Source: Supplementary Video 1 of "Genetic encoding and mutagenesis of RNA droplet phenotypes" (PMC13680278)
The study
The authors work in a cell-free system with no living cells. T7 RNA polymerase transcribes a DNA template into RNA that folds into four-armed "nanostars". The arms end in self-complementary kissing loops, which let nanostars bind each other and assemble into droplets. The authors ask how changes to the DNA template affect the droplets.

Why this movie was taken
It is the reference condition, made from the non-amplified, unmutated template ("wild type", WT), for comparison with droplets from mutated template. Red is malachite green dye (excited at 640 nm) bound to an aptamer built into one nanostar arm, so it reports the RNA. The DNA is not shown. Single-panel confocal time-lapse at 37 °C in a sealed chamber, 20 min between frames. The printed clock runs from 00:00:00 to 65:40:00 (h:m:s); in the matching figure, time is counted from the start of transcription. Scale bar 100 µm.

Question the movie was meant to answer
How do the number, size, shape, position and internal appearance of WT RNA droplets behave over time?

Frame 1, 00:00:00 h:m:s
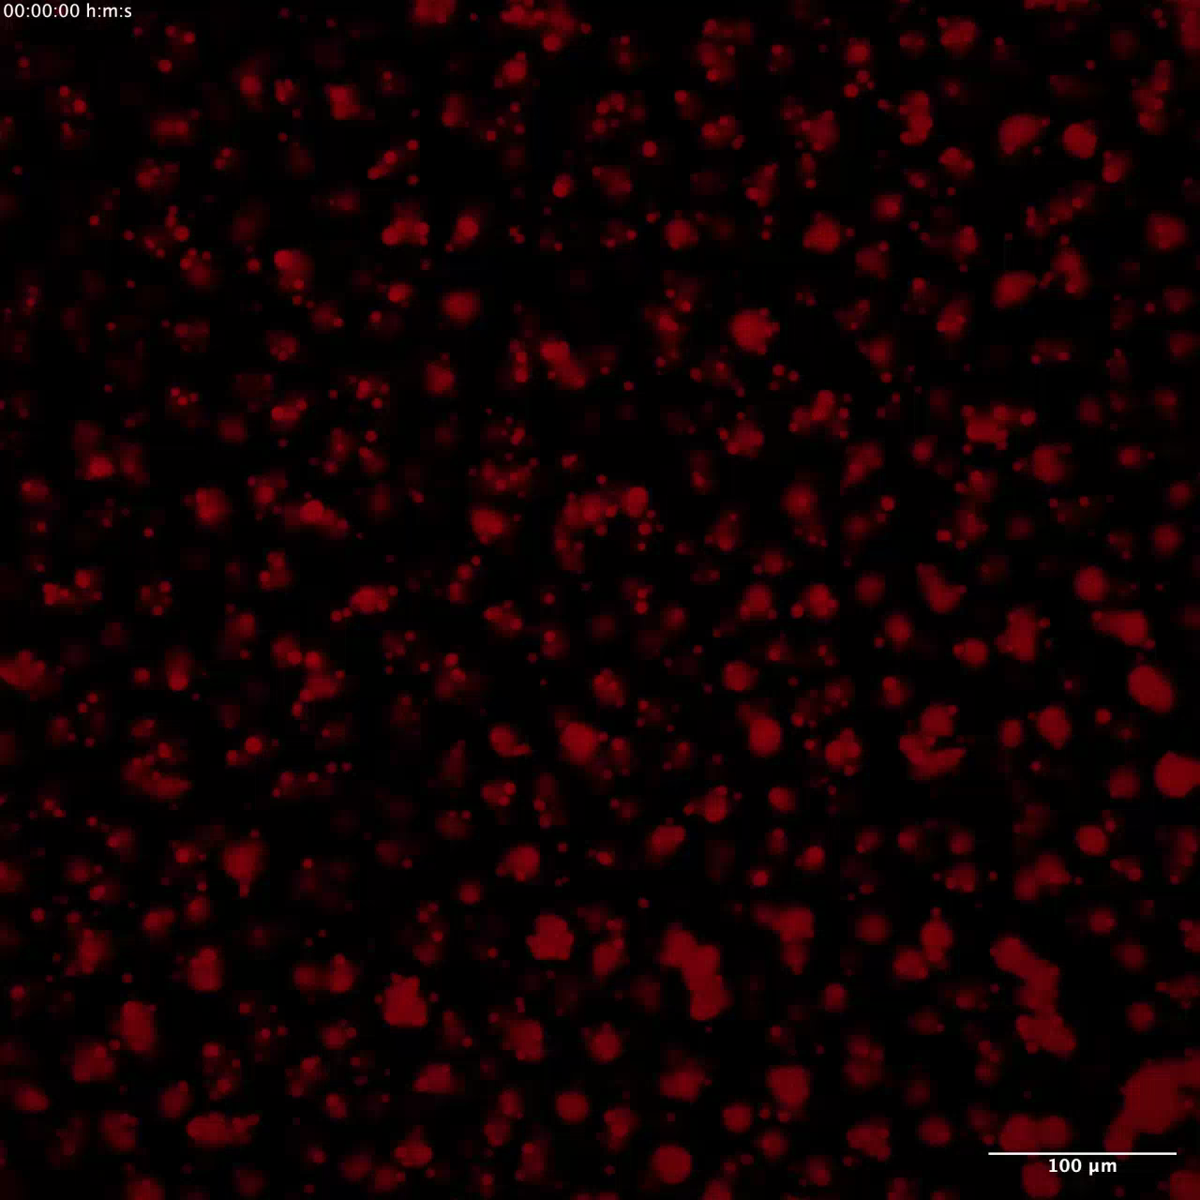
T7 RNA polymerase copies a DNA template into RNA here, with no living cells, and each transcript folds into a four-armed nanostar. Kissing loops at the arm ends pair with those of other nanostars. Because each nanostar can hold several partners through bonds that break and re-form, the RNA condenses into a dense phase that can flow, fuse and round up. Malachite green fluoresces strongly only when bound to its folded aptamer, so the signal reports RNA. The movie asks how droplets from unmutated template grow, merge, settle and age over nearly three days.

Hundreds of RNA droplets already fill the field, yet the clock reads zero, when little or no RNA should have been made. In the matching mutant movie the zero-time image is blank. This image is therefore probably a later moment shown out of place, and its time should not be trusted. Sizes run from beads of about 5 µm to rounded bodies of about 20 µm. Many droplets touch in grape-like clusters, and a few lobed masses, largest toward the lower right, span 50 µm or more. Such outlines suggest that droplets have met and begun merging faster than they can relax to spheres, as expected of a viscous RNA liquid, though one image cannot separate slow fusion from arrested sticking. Blurred droplets beside sharp ones lie at other heights. RNA signal inside the larger bodies looks fairly even, with no obvious cavities.

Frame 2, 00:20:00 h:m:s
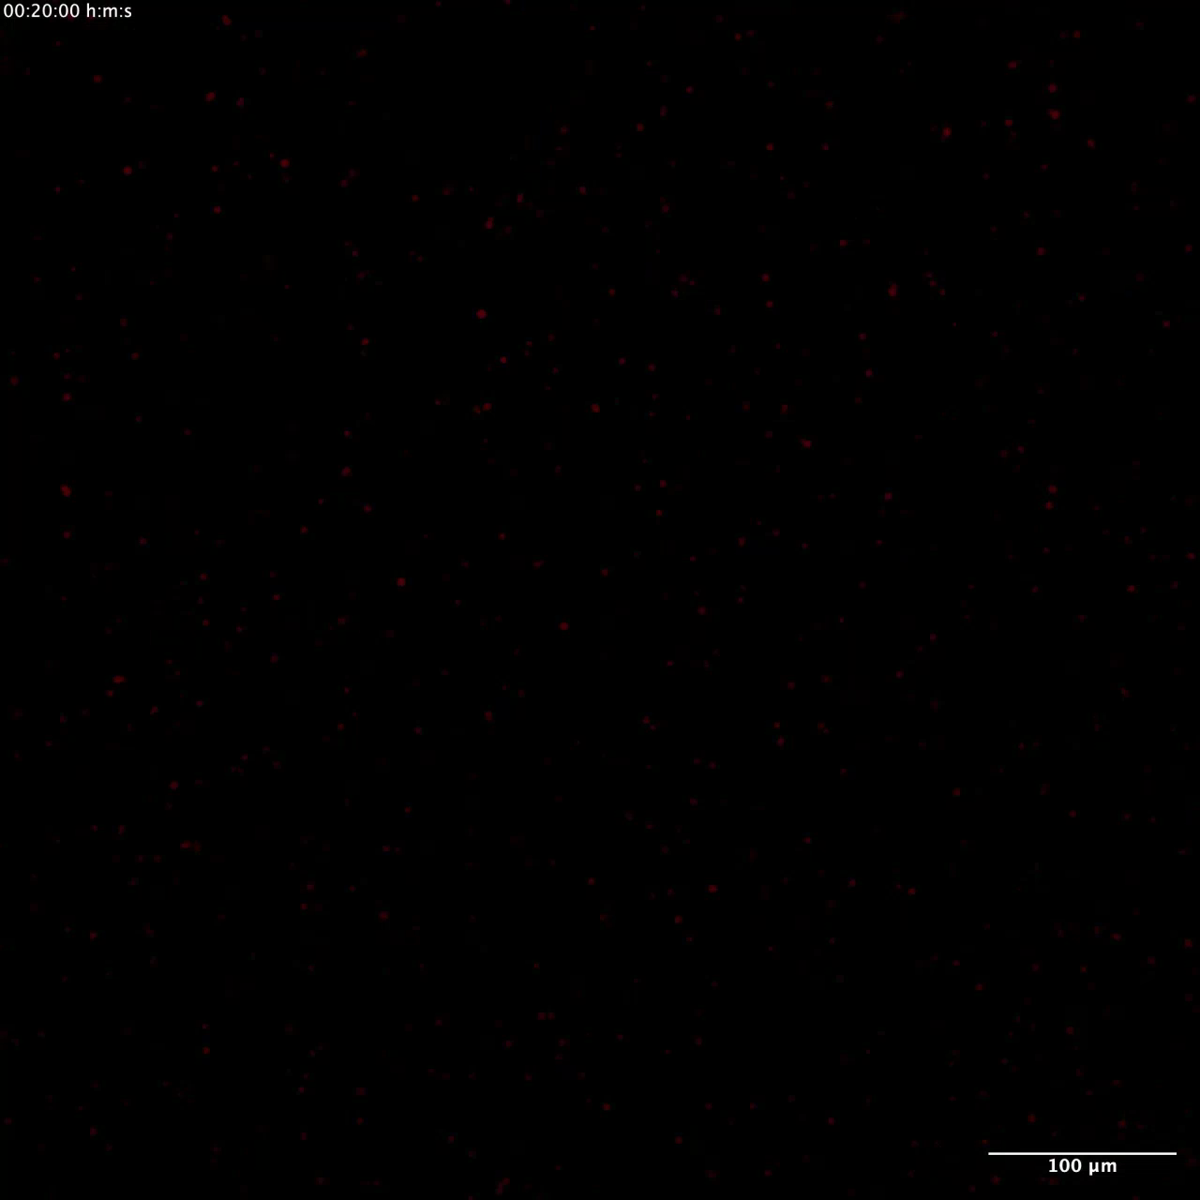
RNA nanostars appear to be only starting to condense: hundreds of faint, separate specks, mostly 5 µm or less, are scattered across the field, and few touch. This fits an early stage in which T7 RNA polymerase has just made enough nanostars for kissing-loop binding to drive phase separation, with droplets nucleating at many places at once. The malachite green signal is dim probably because little folded aptamer has accumulated and each speck fills only part of the optical section.

The large droplets and lobed masses of the zero-time image are gone, with no remnants where they lay. Melting or RNA breakdown that complete within 20 minutes is unlikely at a constant 37 °C, and settling out of focus should leave a blurred haze. This confirms that the zero-time image is misplaced and makes this frame the better starting point for growth.

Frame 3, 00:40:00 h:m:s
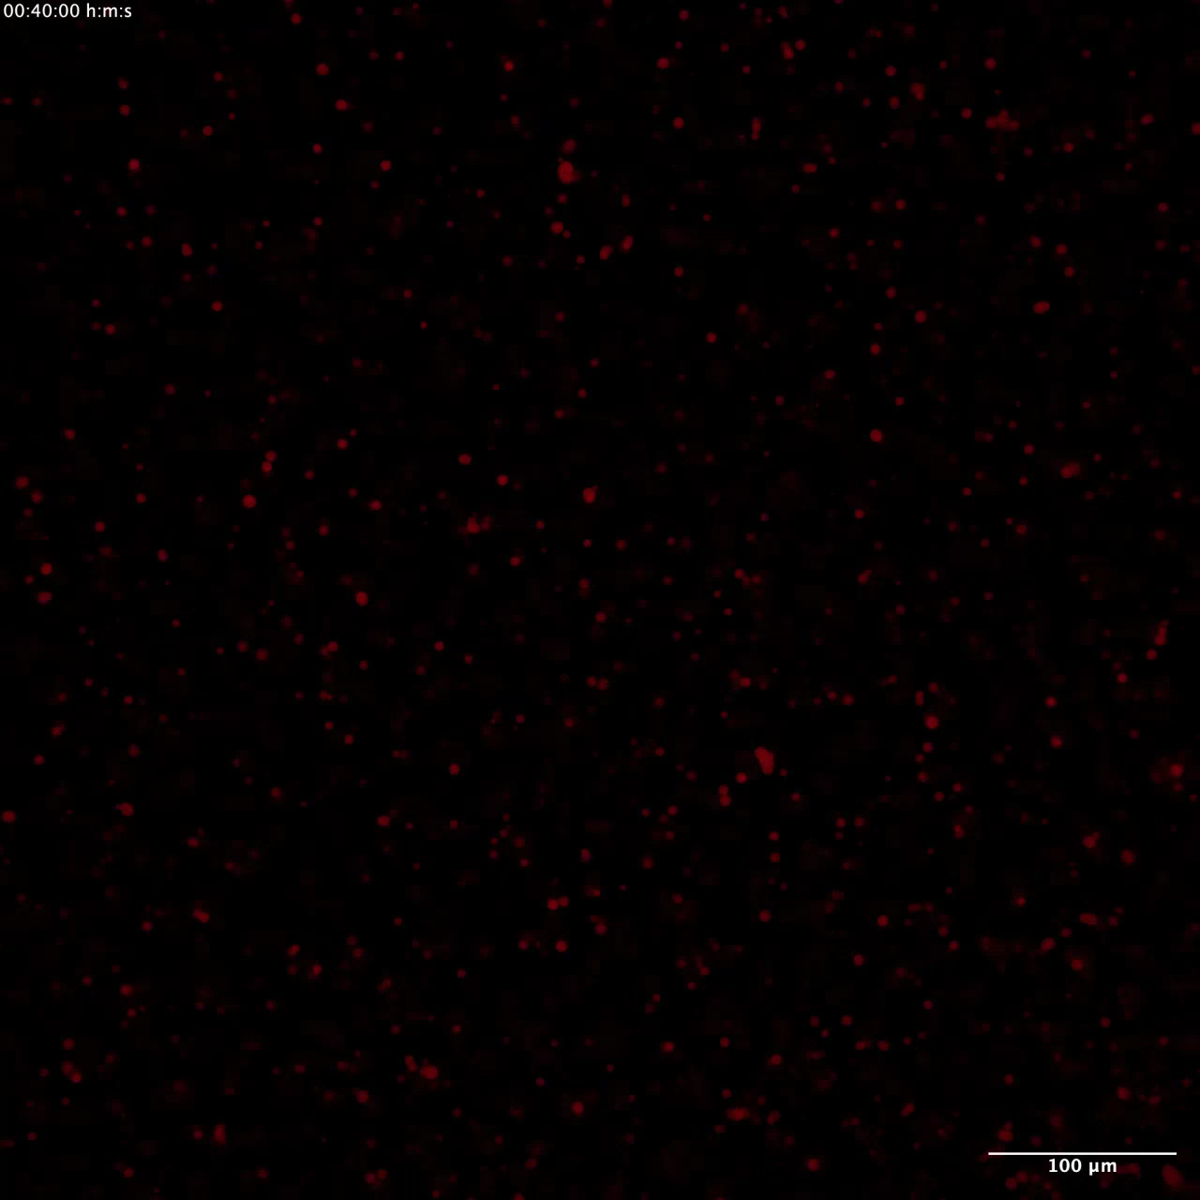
T7 RNA polymerase is probably still adding nanostars faster than the existing droplets can absorb them, so the RNA phase is growing in both droplet number and droplet size. Roughly twice as many droplets are visible, and total RNA signal in the plane is about seven times higher, although a typical droplet is only about one and a half times brighter. Most are now about 3–6 µm across. Some of the gain could be specks that were too dim to see earlier, or droplets sinking into the focal plane. The hazy spots between the sharp ones suggest that many droplets still lie at other heights.

Droplets have also begun to meet: pairs and short chains touch, and a few bodies reach about 10–15 µm, one of them elongated. These are probably merging droplets that have not yet rounded up, though no fusion is caught and droplets cannot be matched across the 20 min gap. Growth from specks again supports treating the zero-time image as out of sequence.

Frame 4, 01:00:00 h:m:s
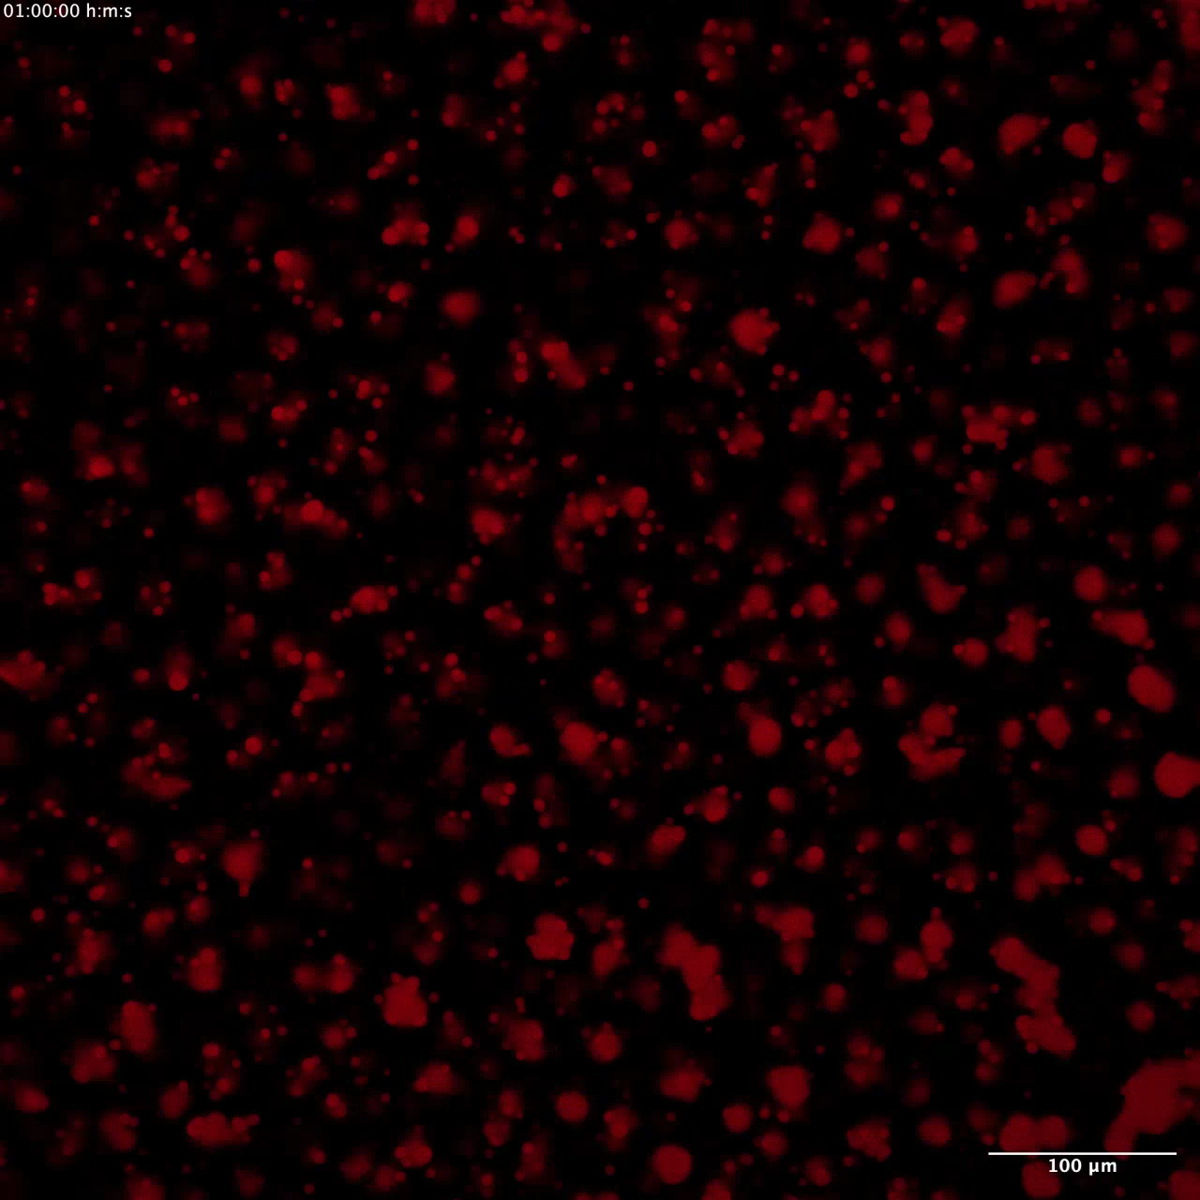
RNA droplets have shifted from growing mostly as separate beads to building large bodies by meeting and joining. Rounded bodies of about 15–20 µm are now common, and a few lobed chains and masses span 50–70 µm. One 20 µm sphere holds the volume of about 64 beads of 5 µm, so merging, fed by continuing transcription and probably by droplets sinking from the solution above, explains this jump better than nanostar uptake alone. A shift in focal height could exaggerate it.

Smooth necks and blended lobes suggest that the kissing-loop network still flows, but rounds up more slowly than new droplets arrive; small beads still stud many larger bodies. The malachite green signal inside the large bodies is mostly even, so nanostars appear well mixed. Larger bodies gather toward the lower right, perhaps from uneven settling or a tilted chamber.

The zero-time image is this same moment: every droplet there sits in the same place with the same outline. It therefore says nothing about the start of the reaction.

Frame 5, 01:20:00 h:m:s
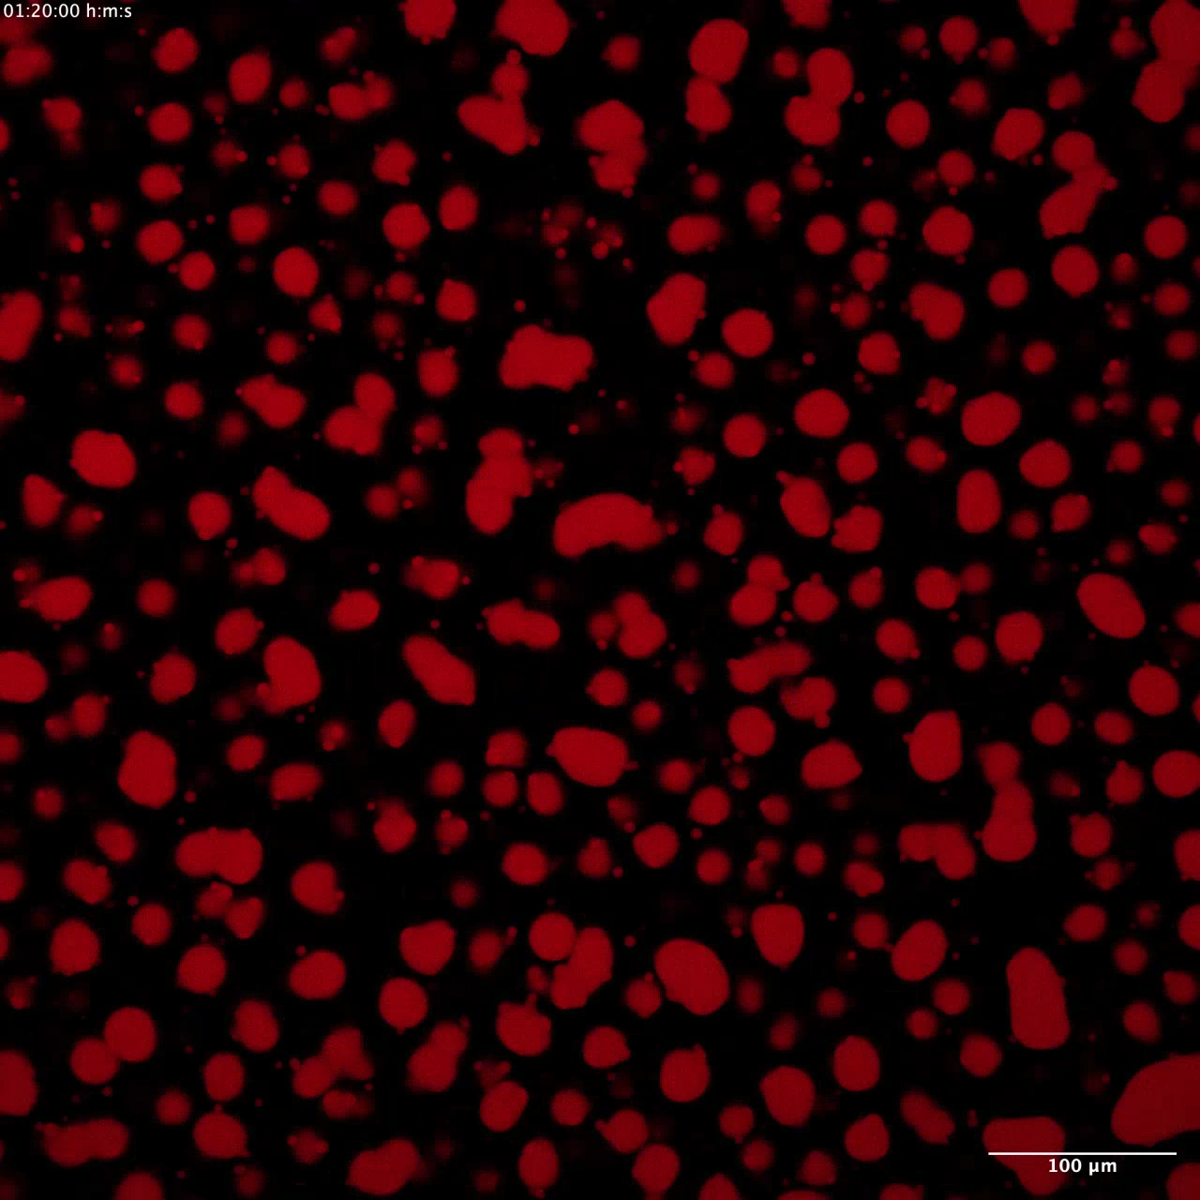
The RNA droplets are coalescing and rounding up, so the nanostar network is behaving as a viscous liquid with kissing loops that keep swapping partners. Several bodies stay in place long enough to match: in the lower half, a lobed chain has become a smooth capsule about 55 µm long, a necked mass has become an oval, and knobbly clusters have become nearly round. This weakens arrested sticking as the explanation for the earlier lobes. Shapes relax within tens of minutes, while fresh contacts still leave peanuts and bent bodies.

Free beads are much scarcer, and most bodies are now about 16–27 µm across. RNA covers far more of the plane, which merging alone would not explain; continued transcription and settling from above probably both contribute. Holding position suggests that droplets now rest on the chamber floor. Large bodies have also appeared across the upper left, so the earlier lower-right bias was probably uneven arrival or a tilted focal plane. Malachite green signal is brighter and even inside, without visible cavities.

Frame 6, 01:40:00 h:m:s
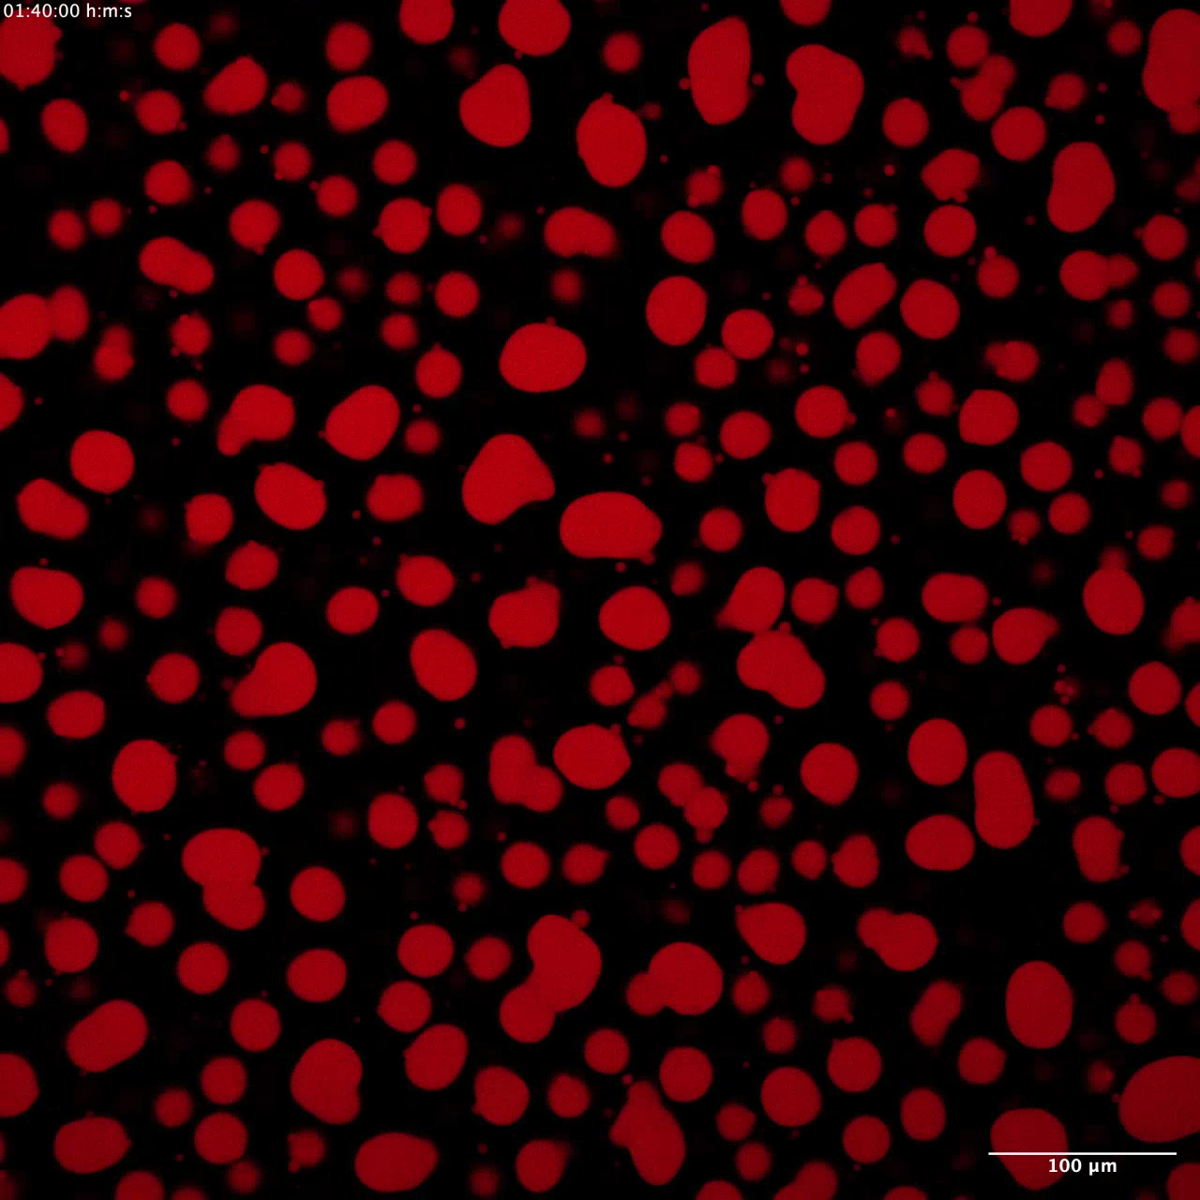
The RNA droplets are both fusing and still gaining RNA. Neighbours that already touched are flowing into single bodies: near the top, one stacked pair has become a smooth oval and another a bean. In the left half, a two-lobed mass is now an egg and a stacked chain a pear. The capsule toward the lower right has also shortened from about 53 to 47 µm while widening in place, as expected if surface tension is slowly pulling a viscous liquid round.

Isolated droplets of 20–25 µm have barely moved but widened by about 1.5 µm, which is roughly a fifth more volume if they are spheres, and their malachite green signal rose by about a tenth. Uptake of newly made nanostars and of tiny beads probably both contribute, so transcription still appears to be feeding the dense phase. Free beads and out-of-focus droplets are fewer, suggesting that the supply settling from above is running down and that nucleation of new droplets is rare. New lobed contacts persist, so merging is not finished. Malachite green signal remains even inside each droplet, without visible cavities.

